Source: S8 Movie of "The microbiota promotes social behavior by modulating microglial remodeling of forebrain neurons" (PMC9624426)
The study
The authors raise zebrafish larvae either germ-free (no microbes) or conventionalized (derived germ-free, then given a normal microbiota on day 0), and ask whether the microbiota affects social behavior, forebrain neurons and microglia, the brain's resident phagocytes.

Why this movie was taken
It is the germ-free half of a pair; S7 Movie shows a conventionalized larva. A live 7-day-old larva carrying mpeg1:mCherry, which labels microglia and also circulating macrophages, was imaged in the forebrain on a spinning disk confocal (20x lens, 1 µm slices). The fish line also carries GFP in a set of forebrain neurons, but the caption names only the mCherry label. Each frame is a maximum-intensity projection of one volume. It is a single grayscale panel that appears inverted, so labeled cells look dark on a pale background. One volume per minute; the printed clock runs from 00:00 to 00:18, read as minutes given that rate. Scale bar 20 µm.

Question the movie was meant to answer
How do the labeled cells and their processes behave over about 20 minutes in a larva raised without microbes?

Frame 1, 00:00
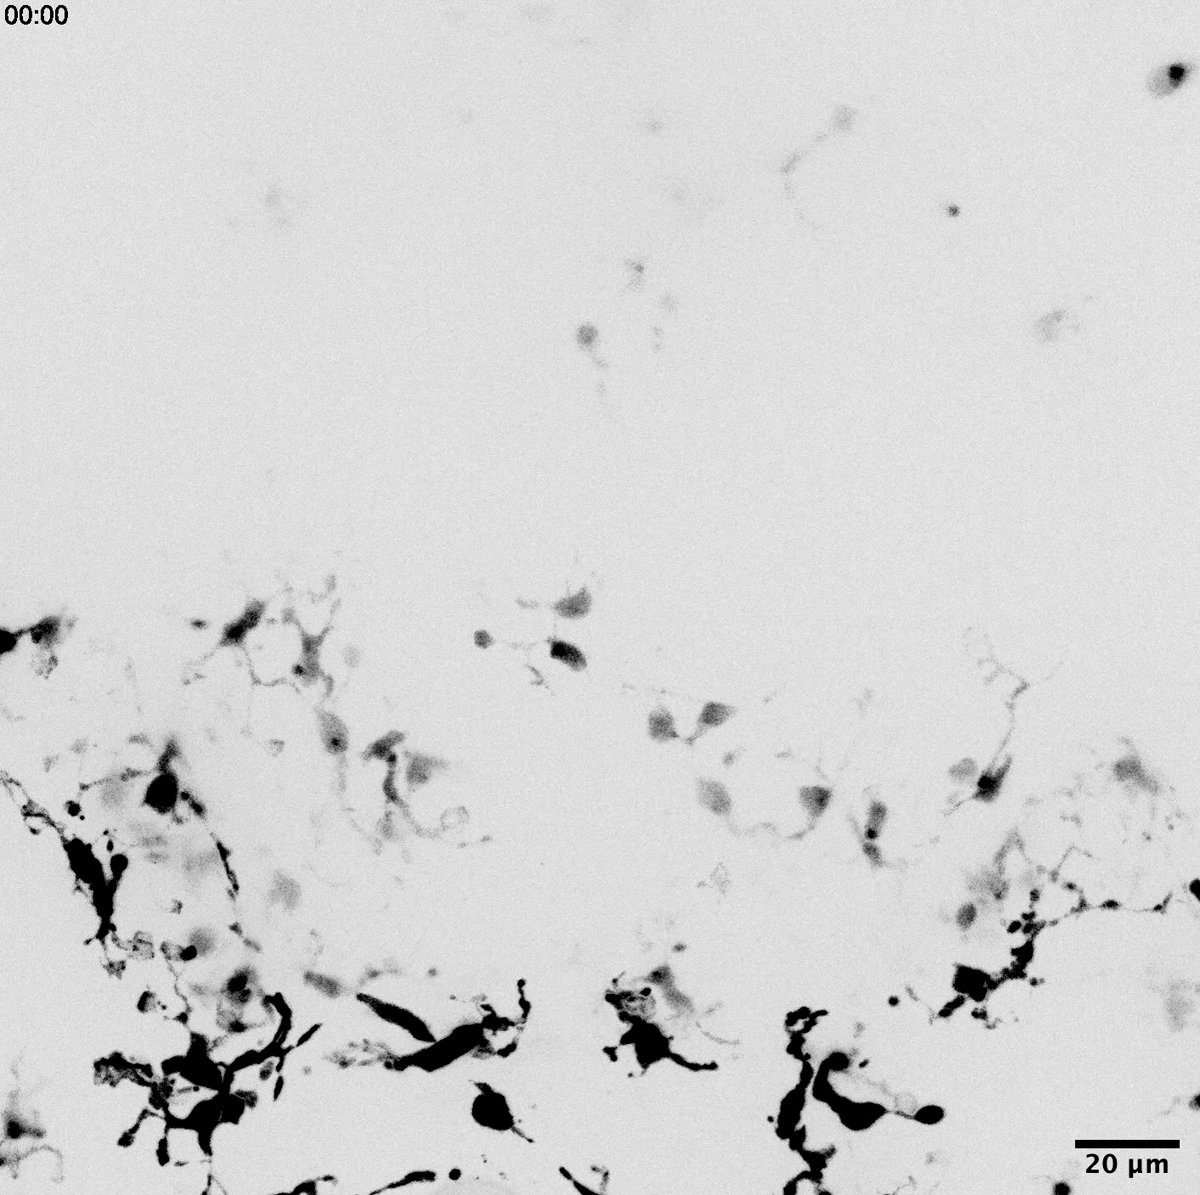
Microglia, the brain's resident phagocytes, share this larval forebrain with neurons that are still wiring up. They normally extend and retract processes through the tissue, and work in other settings shows them engulfing dying cells and remodelling neuronal arbors. mpeg1:mCherry reports macrophage-lineage identity, not activity, so it marks microglia and also macrophages in vessels or at the brain surface. This larva has had no microbes, and the movie tests how its cells and processes move without microbial signals, to be set against the conventionalized larva.

At the start, the labeled cells already differ widely in form. The most strongly labeled ones form a loose band along one side of the field. Several are ramified, with thick, knobbed branches and beaded processes tens of micrometres long, as expected of microglia surveying tissue. Others are smooth and elongated or compact with few branches, and could be macrophages or less branched microglia; shape alone cannot decide. Some branches end in small rings or pale-centred swellings, possibly phagocytic cups or vacuoles.

Beyond them lie fainter cells with small bodies and fine processes. They may be deeper or weakly expressing microglia, or possibly GFP neurons if that signal reaches this panel. Farther out, labeled cells are sparse. Motility cannot be judged yet.

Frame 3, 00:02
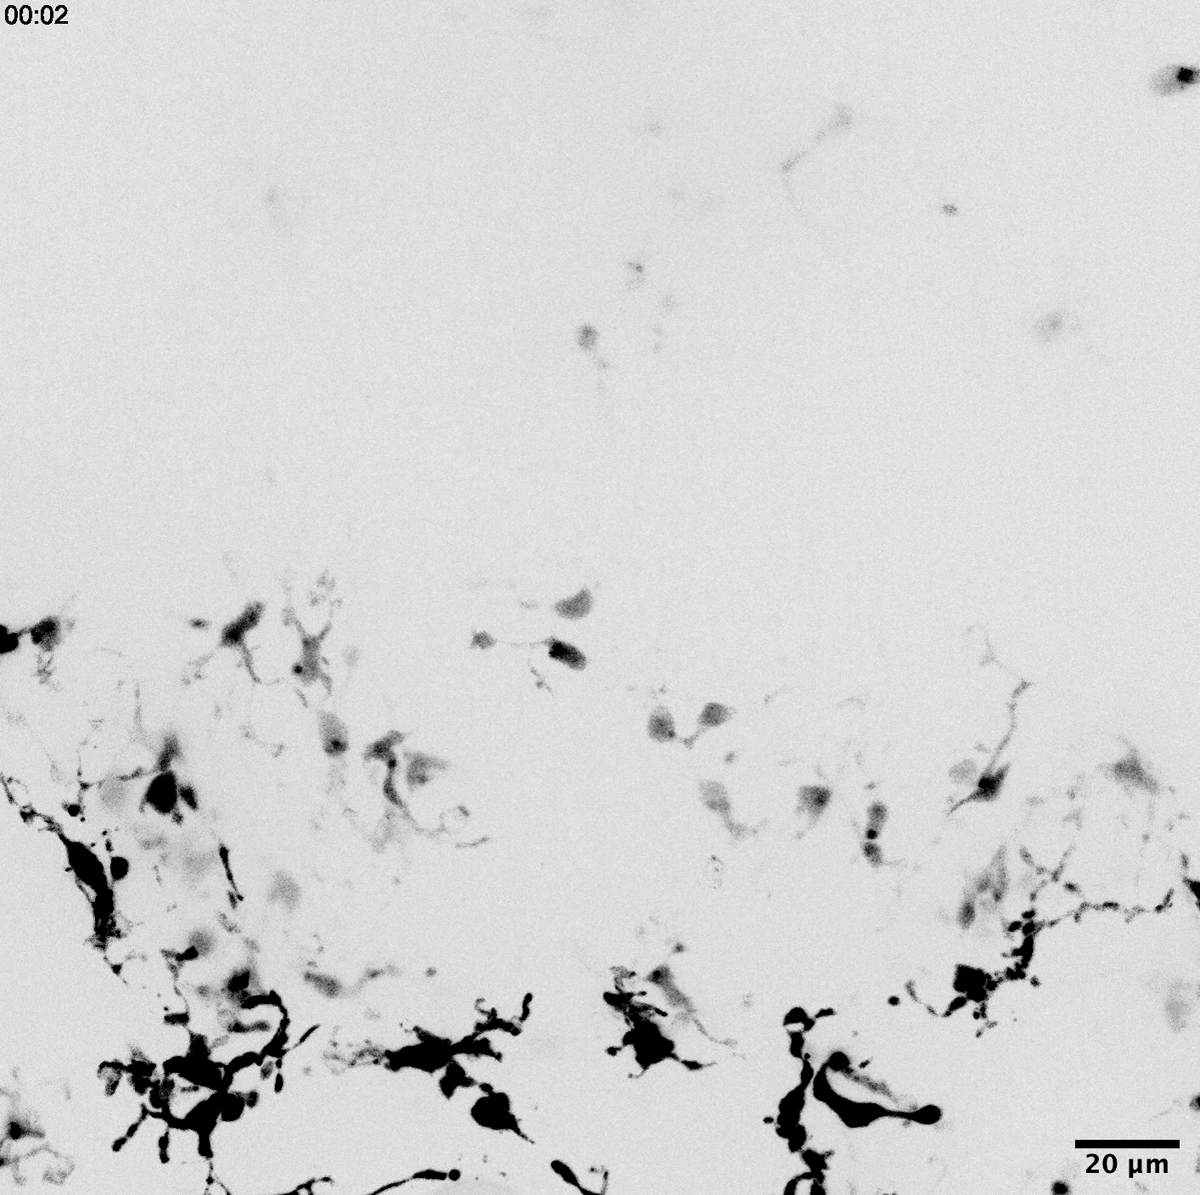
Without microbes, this larva's labeled cells still change within minutes, and one of them is probably crawling. A smooth, slender body, about 18 µm long, starts beside the elongated cell in the strongly labeled band, with a narrow gap still visible between most of its end and that cell. By one minute it overlaps the cell and shortens; by two it is gone from that side while a lobe appears on the opposite side, toward the compact cell nearby. A separate amoeboid cell sliding past explains the gap and the paired loss and gain; a retracting arm with new protrusion elsewhere remains possible. Whether the lobe touches the compact cell is unclear.

Other bodies stay put while their arms change. The large ramified microglia-like cell curls the tip of one thick branch further over, and its lacy ending breaks up into finger-like processes. Several ring-like endings at the base of a neighbouring cell also disappear, so those look more like transient ruffles or cups than lasting vacuoles; no engulfment is visible. Fainter cells mostly hold their positions and shapes, with small changes at fine tips.

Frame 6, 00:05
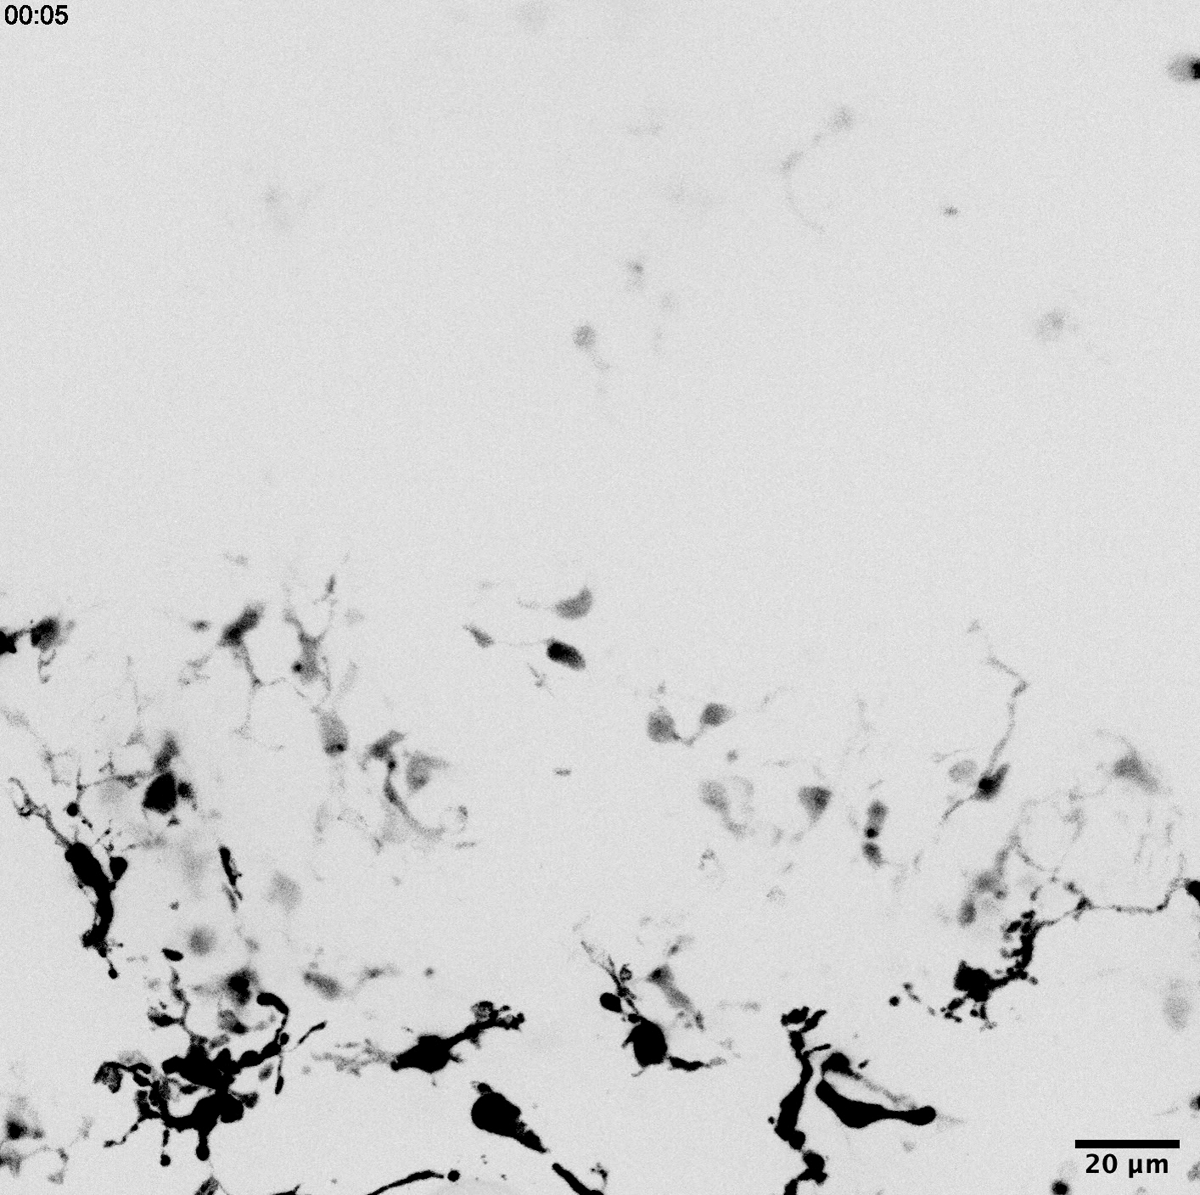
One labeled cell now appears to cross its neighbours while the rest reshape in place. The lobe joins the compact cell at three minutes, lies almost wholly on its near side at four, and by five has left that side as a tapered bulge emerges from the far side. The compact cell's projected area rises from about 45 to 76 µm² on the way, more than a shape change should give. This favours a separate amoeboid cell sliding over or under it, although brief contact is possible. In other wild-type zebrafish larvae, microglial bodies hardly move while their processes do (PMC6855094), so a macrophage or amoeboid microglia is a reasonable guess.

The elongated cell left behind loses most of its short side branches, and the tip of its main arm opens into a small ring, perhaps a ruffle or phagocytic cup; no cargo is visible. The next cell along the band rounds its body and swaps a tuft of short branches for a thinner arm with lacy endings, now reaching roughly 20 µm. Actin turnover is probably redeploying membrane between protrusions, as in microglial surveillance. Most fainter bodies stay put while their fine tips change.

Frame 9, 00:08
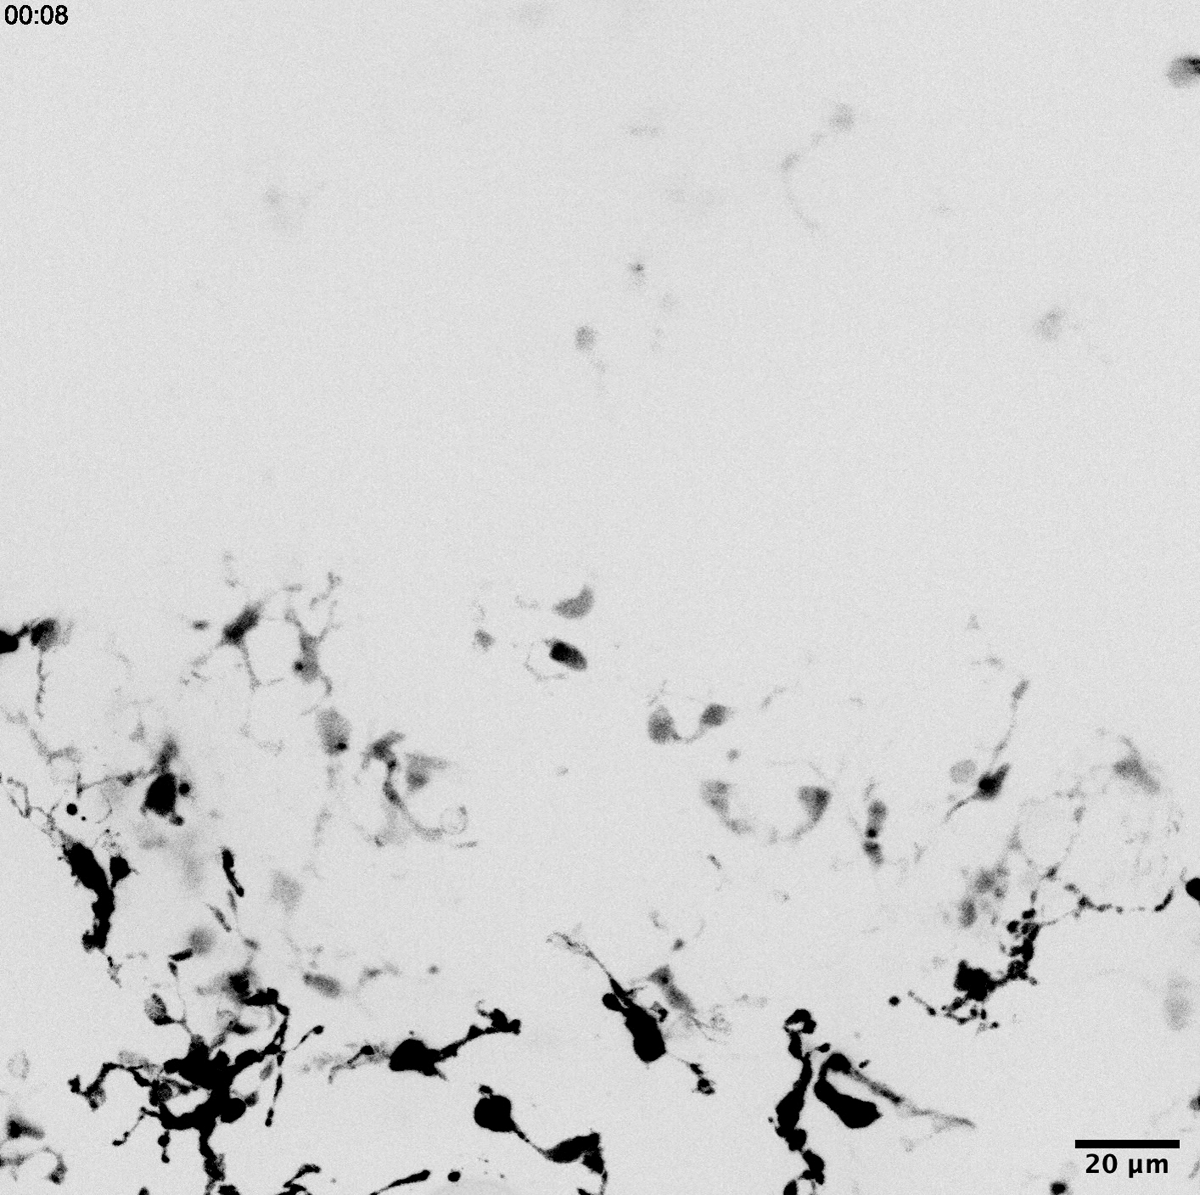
The crossing cell now emerges beyond the compact cell, the clearest sign that one labeled cell migrates without microbes. At six minutes it trails out as a thick tail; by eight it is a lobed body joined only by a thin neck, and the compact cell is back to its earlier area. That cell already had a thin process there, so the neck may be contact or overlap. The mobile cell has gone about 42 µm in eight minutes, roughly 5 µm/min, and overlaps a process at the edge of the field.

The smooth cell with a bulb-ended arm shortens it slightly until minute seven, then by 7–8 µm in the next minute, leaving a blunt body. A much finer process alongside becomes clearer, reaching roughly 25 µm. Actomyosin contraction could pull in the thick arm this fast.

The elongated cell's ring-like tip has closed into a knobbed hook, favouring a transient ruffle or cup; no cargo is visible. The next cell becomes spindle-shaped, its lacy arm growing while its opposite arm swings round. Among fainter cells, one long process loses its outer segment, by retraction or by drifting out of depth, while bodies stay put.

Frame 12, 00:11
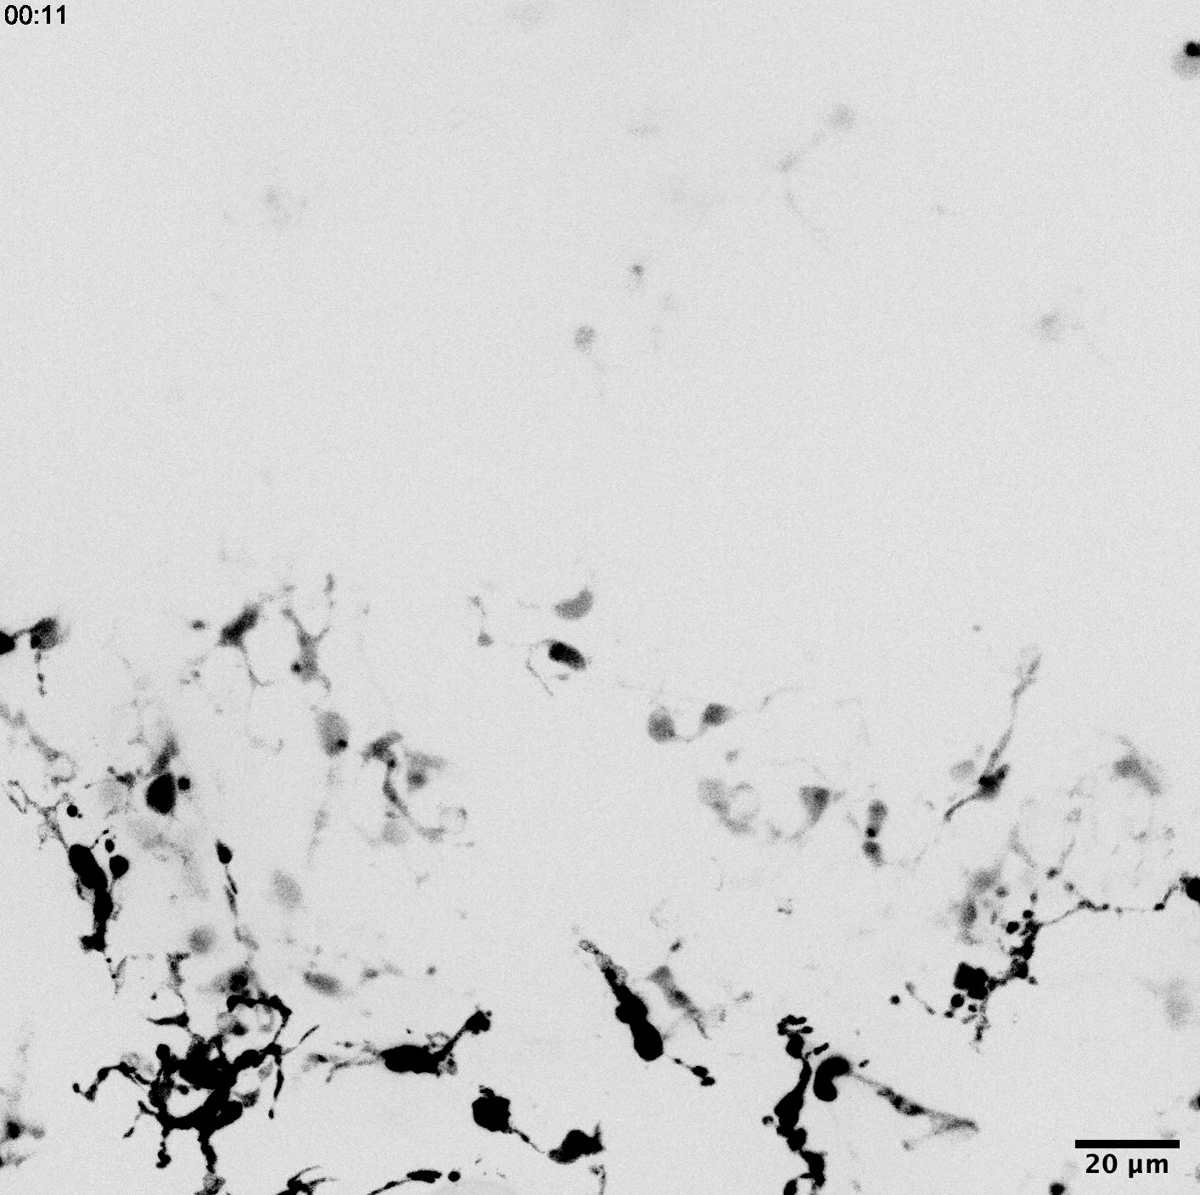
The mobile cell now separates from the compact cell: at nine minutes a clear gap opens at the thin neck, and each keeps its own area and shape. Two cells that had overlapped explain this better than one cell stretching. The mobile cell then pauses near the edge of the field, changing shape but hardly advancing.

Other cells move cytoplasm into existing arms. The spindle-shaped cell's thin, lacy arm widens into a speckled sleeve by minute ten. Its strongly labeled body then extends into the base while the tip pulls back about 5 µm. The cell's rear barely moves, so this is a shape change rather than migration. Contraction behind the advancing cytoplasm may drive it; the pale spots could be vacuoles or membrane folds.

The smooth cell shrinks to a small hooked body while its fine process gains label and a swelling partway along. The process probably belongs to it and receives cytoplasm, although part of the body leaving the imaged volume could contribute.

The elongated cell's knobbed arm shortens by about 6 µm as its hook condenses to a knob. Farther along the band, another cell withdraws its arm by several micrometres and ruffles near its body. Most fainter bodies stay put, and no engulfment is evident.

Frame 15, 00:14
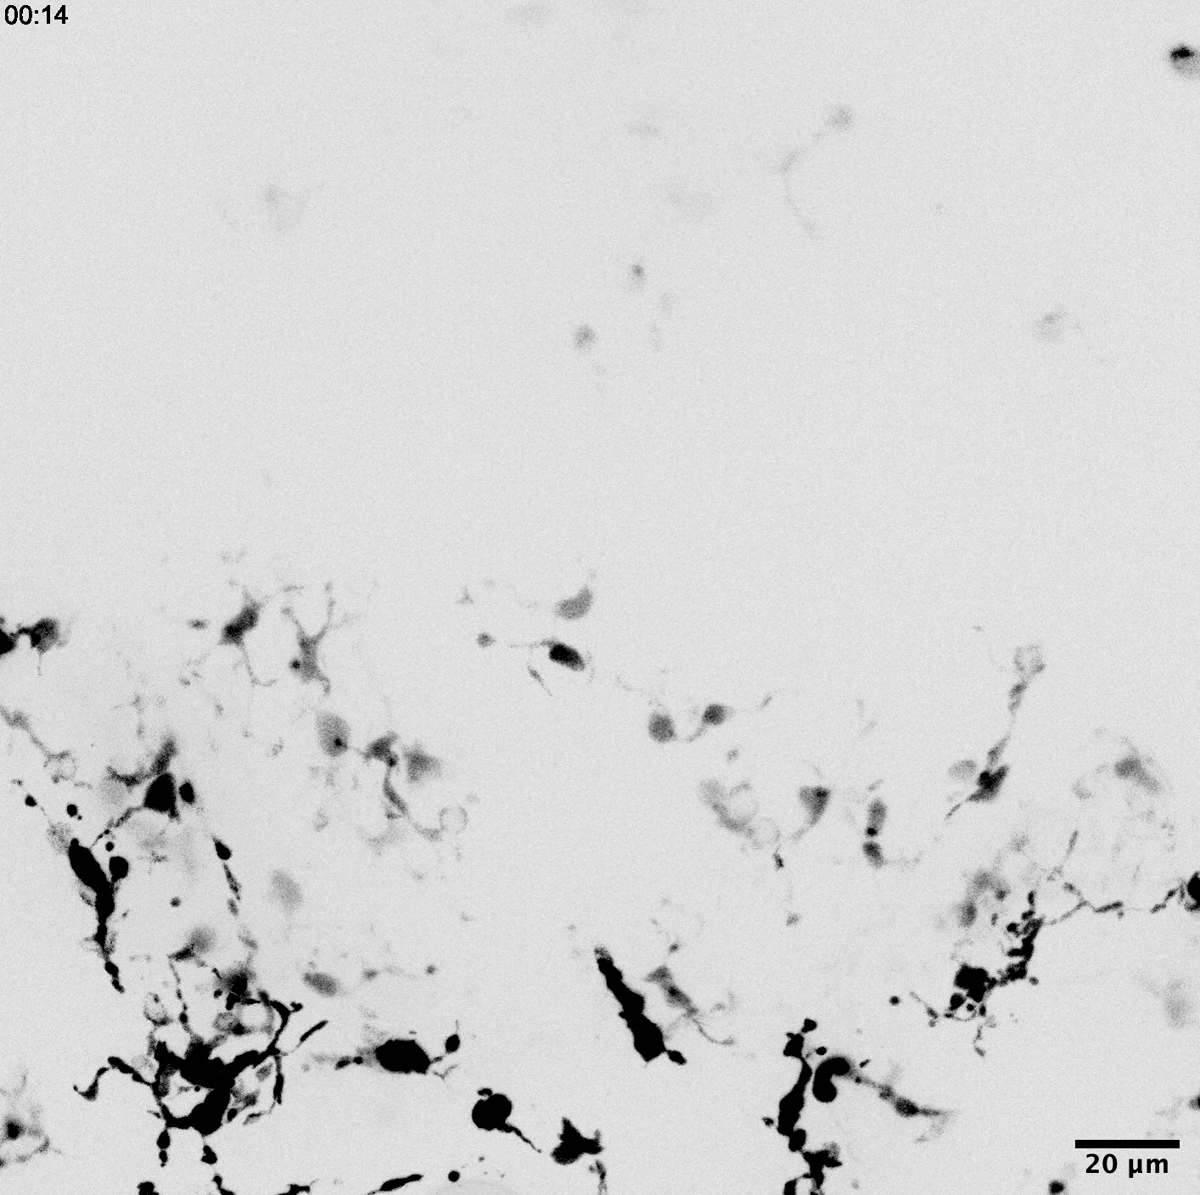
The labeled cells retract some arms while filling others, so remodelling continues without microbial signals. The spindle-shaped cell completes the transfer seen earlier: strongly labeled cytoplasm fills its speckled sleeve almost to the tip as its opposite, beaded arm shortens by roughly 6 µm. Farther along the band, a slender left-over arm of another cell briefly carries a ring-like tip, then thickens; its strongly labeled part reaches about 8 µm farther than before although its overall reach is no longer. Here a thin protrusion is laid down first and then filled, possibly by contraction-driven flow.

The elongated cell loses most of its knob-ended arm over three minutes, leaving a small bead as its body rounds. The compact cell's thin process reaches the mobile cell again at twelve and thirteen minutes, then a gap reopens, so any contact is transient. A nearby strongly labeled body sends a process toward a neighbour, though overlap in depth could mimic touching.

Among the fainter cells, one process opens a terminal ring for about two minutes. Another bends a curved edge into a closed ring about 5 µm across by fourteen minutes, as if wrapping an unlabeled sphere. A third ring of similar size has been there since the start. These could be phagocytic cups, but no cargo is reported. Most bodies stay put.

